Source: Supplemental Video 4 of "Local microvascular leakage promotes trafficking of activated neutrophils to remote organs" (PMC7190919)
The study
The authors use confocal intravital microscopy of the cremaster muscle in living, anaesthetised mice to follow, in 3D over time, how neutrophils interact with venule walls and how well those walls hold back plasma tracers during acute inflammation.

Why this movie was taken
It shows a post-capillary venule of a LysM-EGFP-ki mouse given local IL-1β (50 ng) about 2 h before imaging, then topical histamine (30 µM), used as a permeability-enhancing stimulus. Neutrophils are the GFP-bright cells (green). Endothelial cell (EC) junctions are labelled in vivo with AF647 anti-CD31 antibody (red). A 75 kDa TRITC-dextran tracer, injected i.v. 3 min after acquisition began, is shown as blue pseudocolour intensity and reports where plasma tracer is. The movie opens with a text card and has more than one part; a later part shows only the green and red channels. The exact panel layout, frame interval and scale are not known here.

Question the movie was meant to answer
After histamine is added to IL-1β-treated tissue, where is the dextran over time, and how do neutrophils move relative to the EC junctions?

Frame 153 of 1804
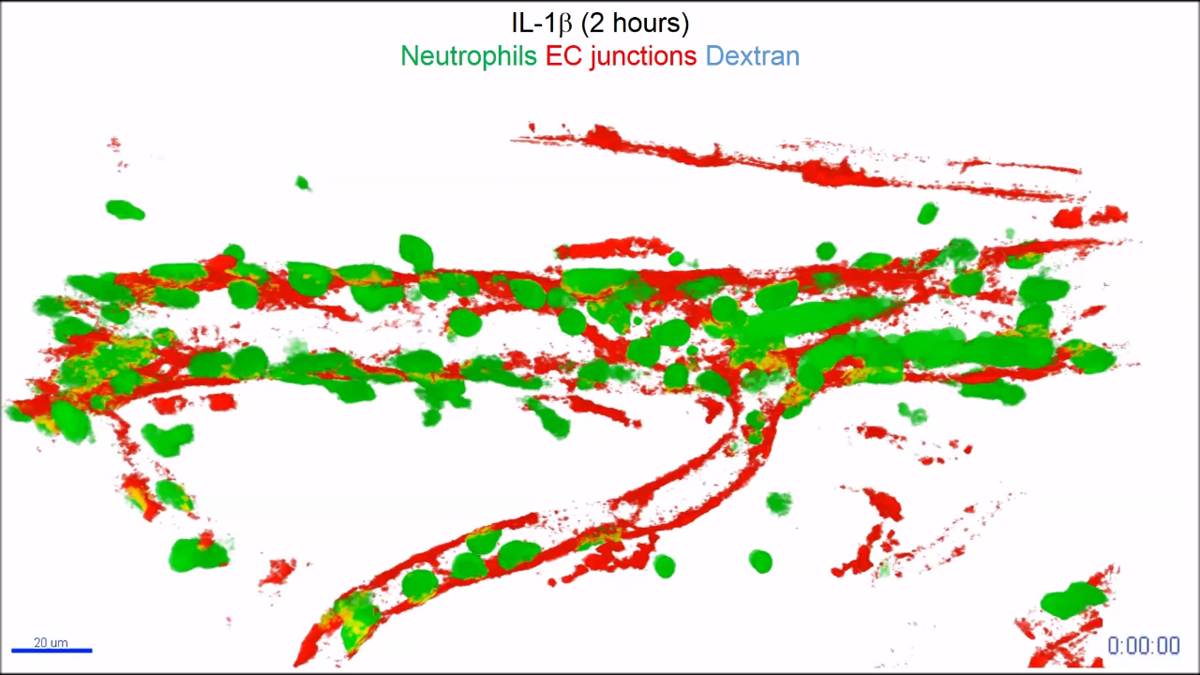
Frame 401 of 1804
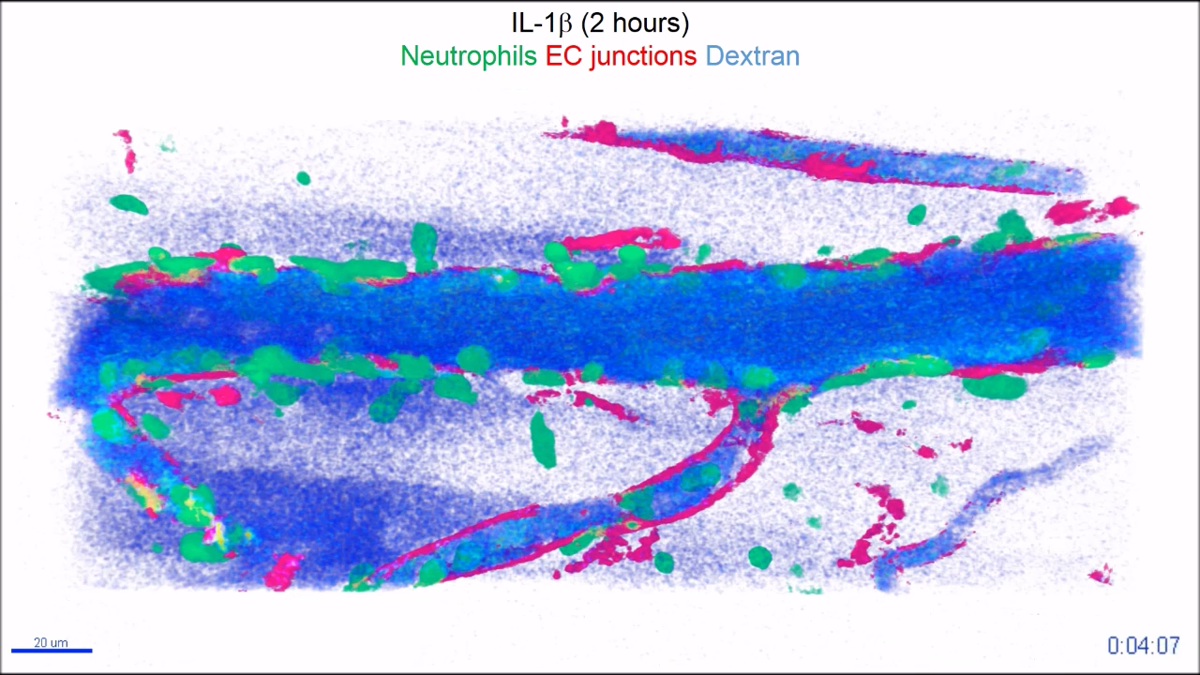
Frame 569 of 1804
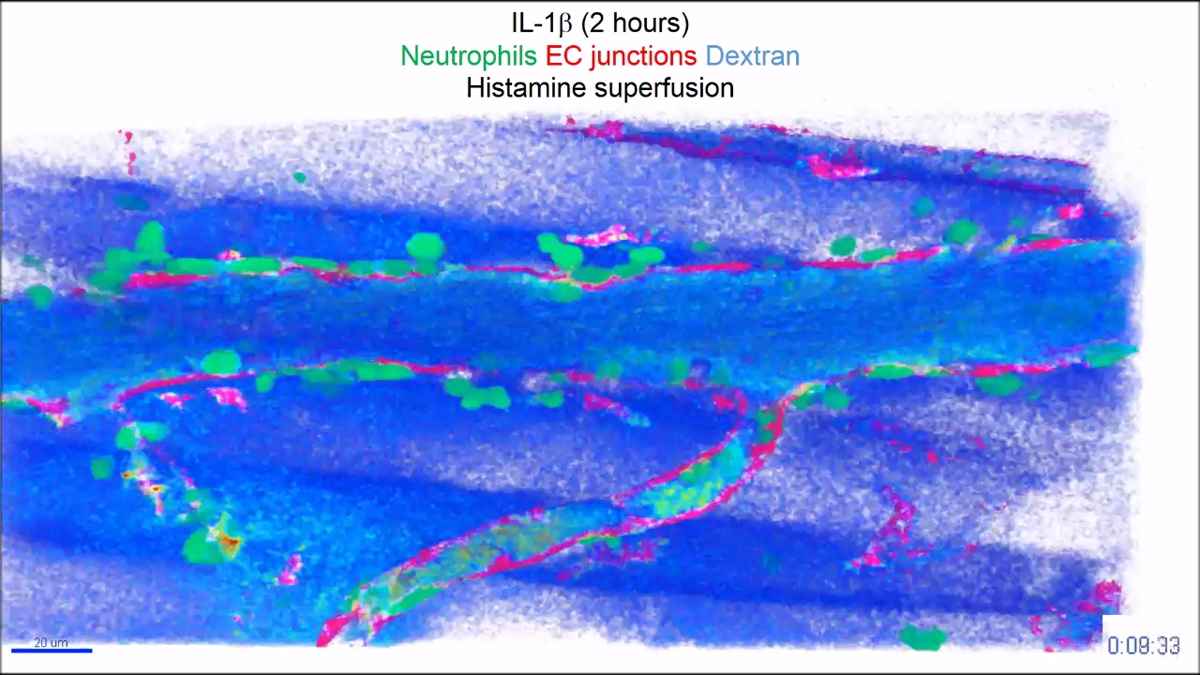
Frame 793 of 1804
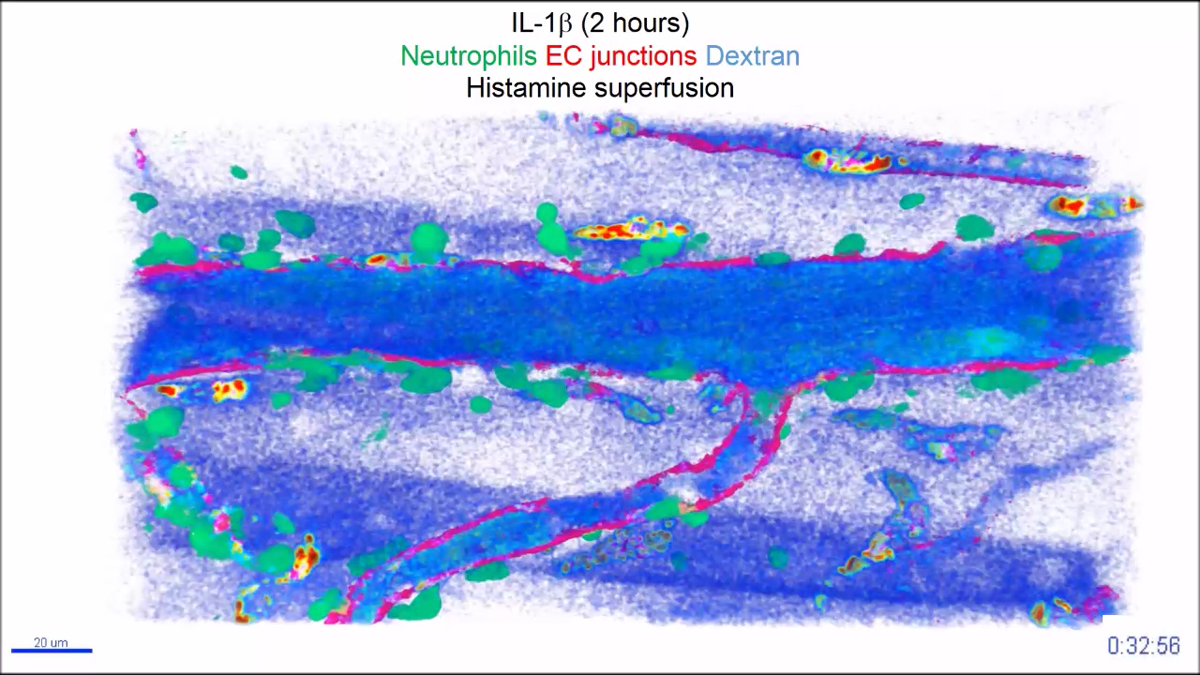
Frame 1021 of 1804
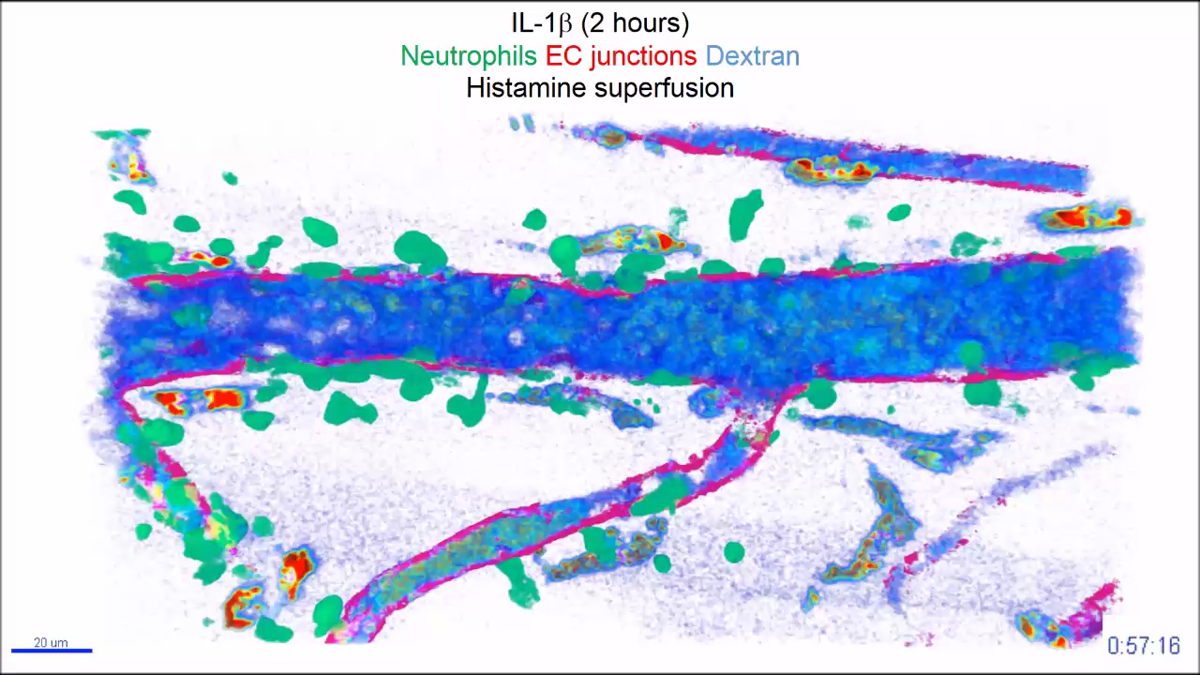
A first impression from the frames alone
Neutrophils persistently gather at and contact dextran-loading perivascular cells. Seen: the neutrophil cluster at the dimple lies directly between the endothelium and one loading cell for the whole hour, and neutrophils touch that cell's ends at 35:09-40:31. On the opposite side a neutrophil overlaps the tip of a branched loaded cell at 814-865 and extends from it. Established: in other tissues perivascular macrophages supply chemokines that mark neutrophil exit sites. Inference: the cell may set this exit hotspot, or neutrophils may use it as a crawling path. Proximity in projection could be chance.

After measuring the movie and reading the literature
Neutrophils near tracer-loaded cells beside a venule
Neutrophils stay between the vessel wall and one tracer-loaded cell for the whole movie, but many other stretches of the wall are occupied just as constantly, five similar cells show no significant gathering, and the same laboratory later found that fewer than 20% of neutrophil exit hotspots lie near macrophages.

The first reader proposed that neutrophils persistently gather at perivascular cells that carry anti-CD31 antibody and later fill with dextran, and that such cells may set exit sites or serve as crawling paths. Two tests the idea needs cannot be run here: contact in depth, because only projections survive, and cause.

Seen. One elongated loaded cell lies outside a dimple in the venule. Neutrophil signal sits between it and the endothelium in 66 of 66 sampled time points, so persistence is right, although the deep part of the dimple empties for a time (1 of 22 time points occupied, frames 793-969). Neutrophils stay near its left end, and one rounds its right end at 33-38 minutes. Another briefly overlaps the tip of a branched loaded cell.

Is this more than crowding? Persistence is not special: 32 of 78 same-shaped windows on that wall are equally constant. The amount of neutrophil is raised early (0.219 against 0.083, P 0.02; 1155 against 471 px, P 0.03), then falls to chance (P 0.59 and 0.28 after 26 minutes). Over all frames P is 0.14. Of five other wall-adjacent loaded cells, none shows a significant excess; one is borderline once (P 0.06). So the excess is 1 of 6 cells, about P 0.12 after correction. Away from the main venule, two cells had no neutrophil within 1 µm and a third had one 74% of the time, without a null. Accumulations as strong occur where no loaded cell was marked. The window test sees the visible cluster, but its power for weaker gathering is unmeasured. Pooled tests in this movie and Video 1 failed planted controls and count for nothing.

The source paper reports dextran uptake by perivascular cells and excludes those regions from analysis. Figure 2B shows this venule with its loaded cells. Figures 1-4 contain no measurement of neutrophil contact with them; Figures 5-10 and the supplementary figure pages were not opened.

The nearest paper opened is PMC9672103, in the same reporter mouse and tissue under TNF. About 70% of neutrophil exit hotspots lay within 10 µm of mast cells and fewer than 20% near macrophages, although macrophages were more abundant; macrophages there phagocytose injected anti-CD31. That makes macrophage identity likely but not shown for the cells here, and a single hotspot beside one is what that minority, or chance, would give.

Verdict: persistent presence is confirmed at one cell but is no more constant than at many other wall positions; the early local excess is suggestive only; general gathering and any guiding role are not supported. Distances in the raw 3D stacks with macrophage and mast-cell labels would decide it.

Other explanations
1. The exit hotspot at the dimple is set by an unlabelled perivascular mast cell (about 12%). For: PMC9672103, same tissue, TNF, about 70% of hotspots within 10 µm of mast cells. Against: no mast-cell label here; the stimulus is IL-1β.
2. Cell A itself sets the exit site or is a crawling path (about 8%). For: early excess and passage round its right end. Against: 0 of 5 other wall-adjacent cells show it; the excess fades while A becomes brightest; one case.
3. Projection overlap only (may hold for some contacts under any rival). For: blended colours where neutrophil and loaded cell overlap. Against: the neutrophil at A's right end follows its edge over several time points.
4. Cell A is a pericyte, fibroblast or mast cell that ingested tracer (about 5%). For: no marker excludes it. Against: strong antibody and dextran uptake fits macrophages best.

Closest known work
PMC9672103 (opened by passages), Nat Commun 2022, nearest: LysM-EGFP cremaster, confocal intravital, TNF. About 70% of transpericyte hotspots <10 µm from mast cells, <20% near perivascular macrophages, although macrophages were more abundant and evenly spread; macrophages phagocytosed injected anti-CD31 and were excluded. Differs: TNF rather than IL-1β plus histamine; macrophages not dextran-loaded. Left as new: only that one hotspot-side cell here also took up dextran.
PMC7190919 (opened by passages): source; dextran uptake by perivascular cells, nothing found on neutrophil contact.
PMC4961461 (opened by passages), eLife 2016: skin perivascular macrophages take up i.v. TRITC-dextran; cites Abtin et al. 2014 for GFP+ perivascular macrophages guiding neutrophils in infected skin, with about 80% of dextran-acquiring cells outside that set. Differs: skin, steady state, 2 MDa.
Abtin et al. 2014 (Nature Immunology): not returned by search, not opened; known here only as cited in PMC4961461.
PMC6303217 (abstract only): CXCL1 in cremaster mainly from endothelium and pericytes.

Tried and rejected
My own earlier statement that the dimple empties: corrected by a check (deep/left part only).
Ring occupancy for cell A (0.064 against 0.094, P 0.68): about 6 independent positions; agrees with the late result.
Minimum-gap test: saturates for most cells (null under 1 µm in 73-100%), so a weak test.
Pooled mask overlap, main movie (P about 1.0): failed its planted control (15 added neutrophils, P 0.46). Neutrophils blended over loaded cells are lost from the green mask, biasing towards apparent avoidance; I claim no avoidance. The same loss could hide some contacts in the other tests.
Video 1 pooled test (0.203 against 0.237, P 0.70; P 0.71): failed its planted control (8 added, P 0.21); panel registration r 0.44 and panels may differ in depth. Uninformative, not negative.
The window test has one positive control, the visible early cluster at A; its power for weaker gathering at other cells was not measured.
Repeated frames removed by frame difference, drift corrected on CD31. Masks are hand-drawn and drift a few pixels.

